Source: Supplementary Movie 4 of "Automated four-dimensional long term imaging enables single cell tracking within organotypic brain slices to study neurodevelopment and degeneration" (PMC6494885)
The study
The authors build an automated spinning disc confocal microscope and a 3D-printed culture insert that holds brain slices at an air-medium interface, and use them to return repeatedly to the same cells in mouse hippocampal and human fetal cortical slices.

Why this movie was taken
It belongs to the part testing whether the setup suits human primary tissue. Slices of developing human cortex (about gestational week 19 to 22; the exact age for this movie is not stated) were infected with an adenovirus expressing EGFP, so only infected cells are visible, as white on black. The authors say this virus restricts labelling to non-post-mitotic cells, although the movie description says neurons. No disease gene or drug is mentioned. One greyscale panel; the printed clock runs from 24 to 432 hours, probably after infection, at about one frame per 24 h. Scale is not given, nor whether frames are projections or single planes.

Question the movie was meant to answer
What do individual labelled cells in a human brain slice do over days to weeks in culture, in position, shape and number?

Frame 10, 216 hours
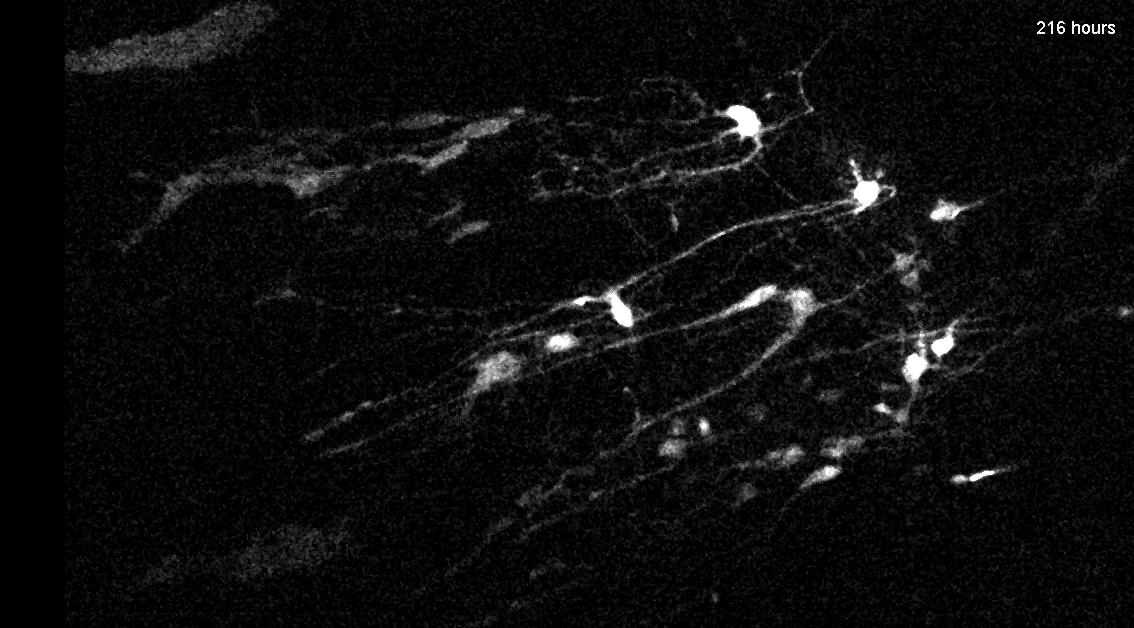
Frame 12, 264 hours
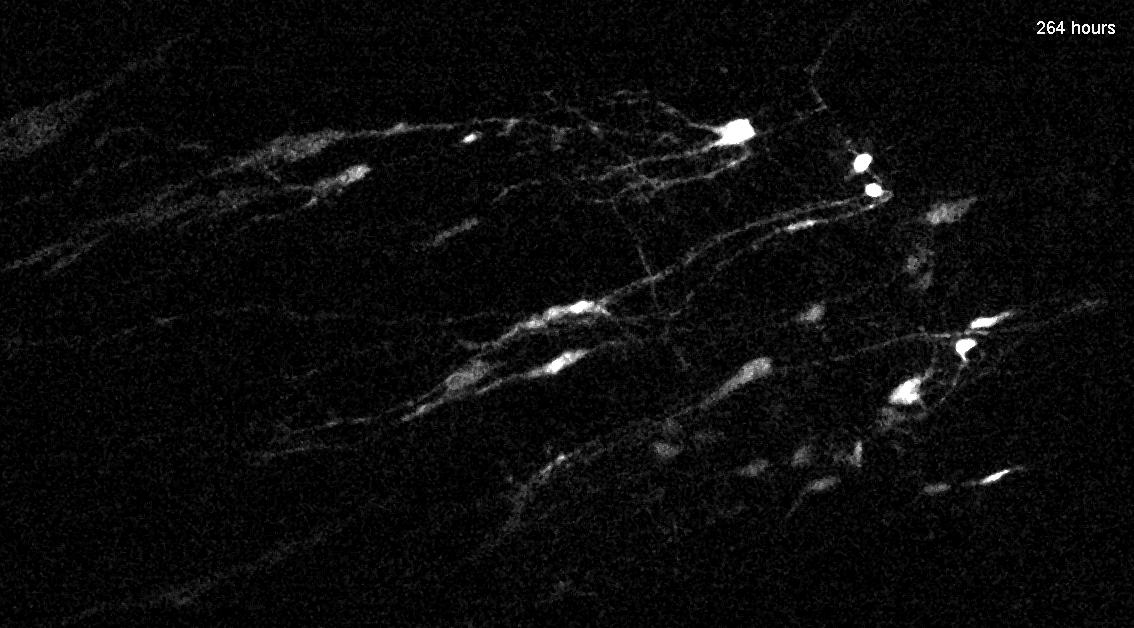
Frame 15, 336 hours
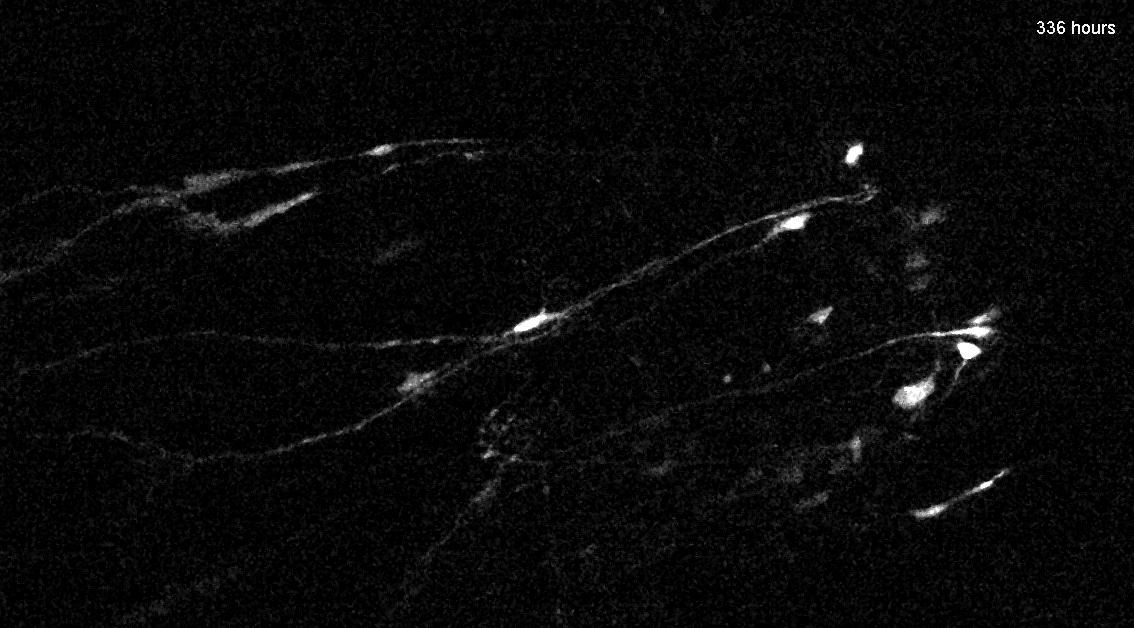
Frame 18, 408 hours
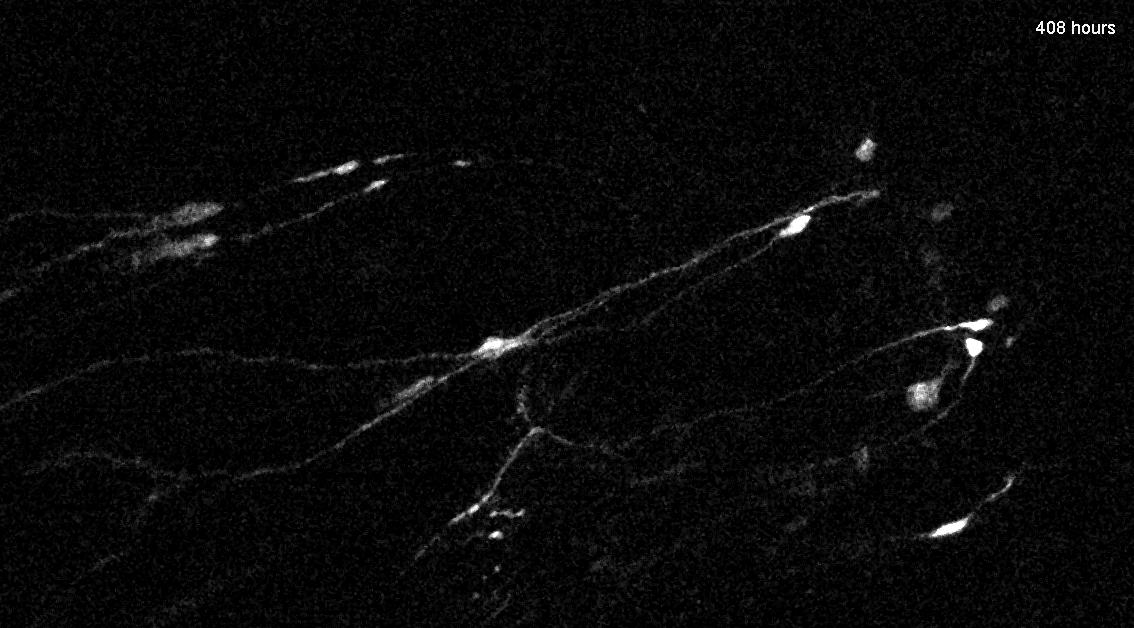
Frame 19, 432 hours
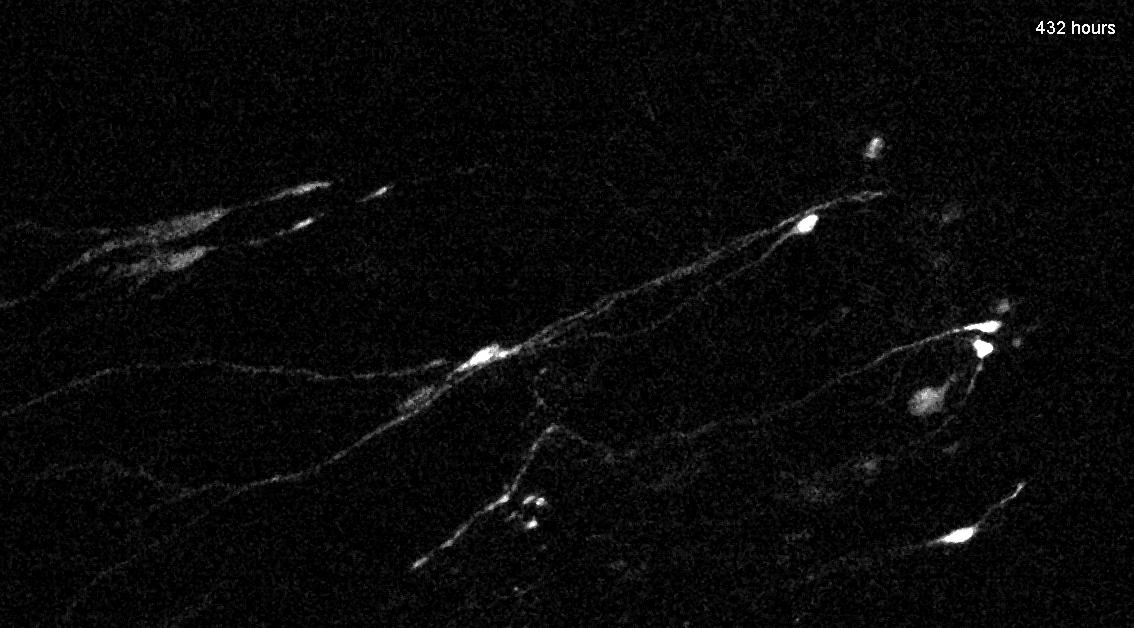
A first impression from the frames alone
The outer cells' rear processes shorten around and after the death of the stout cell they appeared to reach. Seen: through frame 13 the outer upper cells trail processes toward the stout cell's arbor. The stout cell is gone by frame 14, where a beaded line still spans most of the gap. Its inner end then lies progressively closer to the outer somata, in a halting way: a large step by frame 15, little change to frame 18, another step at frame 19. The front cell's trailing process ends beside an inner body that survives, and it stays in place to the end. Inference: the arborised cell may have been an adhesive anchor, so its death released the rears of the outer cells. This could explain why trailing processes have different fates, which the notes list but do not explain. The alternative is that the beaded line is partly debris of the dead cell's own arbor, with the timing a coincidence.

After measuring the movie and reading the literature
Dead neighbour did not release trailing cell processes
In a human fetal brain slice, one of two thin cell processes pointing at a neuron that died became shorter, but only a day or more after the death, while the other kept its length, so a released anchor is not supported by this single event.

Two elongated cells in this human cortical slice trail thin processes toward a stout, branched cell. The first reader proposed that both shortened around that cell's death, and that it had anchored them. Contact, ablation and faster imaging would be needed to test the anchor; none can be done here. The predictions that could be measured, joint and prompt shortening, were not met.

The death is real: the stout cell's signal falls about thirty-fold in the day between frames 13 and 14. Before it, the upper process runs visually into the stout cell's dendrite, but in one colour and probable maximum projections that may be overlap.

One of two processes shortens. The upper process ends near 505, 494 and 488 pixels in frames 14 to 16, then near 401, 419 and 340. An unjittered measurement puts its continuous end at 438 already in frame 16, so shortening begins after frame 15 and by frame 17. The lower process reads 527, 513, 504, 496, 533 and 492; it becomes dim and gapped, but shows no matching loss. The large first step by frame 15 is not found. The same statistic finds a stable end on the front cell's fibre in five of six frames, with one noise hit.

Some results favour the first reader. The upper cell body's largest step, 57 pixels, spans the death, and the lower cell's larger steps follow it. A very faint line seen inward of the processes in frame 15 is mostly gone by frame 16. With landmark drift of 10 to 16 pixels, a modest recession of the lower end is possible. Against it, when a bright body at the end of the front cell's fibre left between frames 14 and 15, that fibre's end stayed; this is a single case and another body remained nearby.

Thinning and beading of delicate processes in an ageing slice, with swellings or small cells shifting along them, fits best. A control fibre keeps its brightness, so bleaching alone does not explain it. Cell type and cause remain inferred.

The source paper does not describe this event; it suggests only for mouse neurons that neighbour death may trigger reorganisation. Rear detachment in migrating neurons, swellings on radial fibres and fibre truncation in human slices are known. No comparable event appears in the two other movies opened. With one death and daily frames, coincidence is the default reading.

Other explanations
1. Adhesive anchor release (about 10%). For: visual continuity with the arbor through frame 13; the soma steps above; upper shortening comes after the death. Against: no large step from frame 14 to 15; lower process not clearly shortened; front cell's fibre end did not move when a body there left (n = 1); contact never shown. 
2. The line was partly the dead cell's dendrite or debris (about 15%). For: beads at x about 595-725 in frame 14 lie on the old arbor and are gone by frame 15; the faint line to x 660 in frame 15 could be a remnant. Against: the part from 290 to 490 joins the outer somata and lasts days. 
3. Small cells migrating along the fibres rather than swellings (about 20%, compatible with the best explanation, so percentages overlap). For: the paper reports cells moving along oRG fibres. Against: identity cannot be resolved at 24 h. 
4. Bleaching, focus or drift alone (about 10%). For: outer cells are blurred and the lower process dims. Against: control fibre keeps its brightness; the upper end recedes about 165 px, against about 10-16 px of drift.

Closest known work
Nearest: the source PMC6494885 (opened): same idea that neighbour death may trigger reorganisation, but in mouse hippocampal neurons and mainly for soma movement. PMC3062553 (passages opened): migrating neurons must detach at the rear, and failure leaves trailing processes and bulbs; same step, but controlled by endocytosis, not death of a partner. PMC7822038 (passages opened): review of radial glia basal processes, with swellings and migrating neurons; matches the beaded look, no retraction on neighbour death. PMC7467727 (passages opened): human cortical slices, oRG process truncation after mTOR disturbance; same tissue, different cause. Left as new: only the unproven link between one death and one process. My searches found no paper on it in human cortex.

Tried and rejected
A band covering both processes first suggested that no end moved; separating them showed the upper one shortens. The best-path window test was too weak for faint segments. The control-fibre ends in a check (895-914) were noise-limited and replaced by checks. A check returned no output and was rerun as a check. Path knots were set by hand and extrapolated inward; jittering them moved the onset of upper shortening from frame 16 to frame 17, so the onset is only bounded. An end before frame 14 could not be measured because the arbor overlaps.

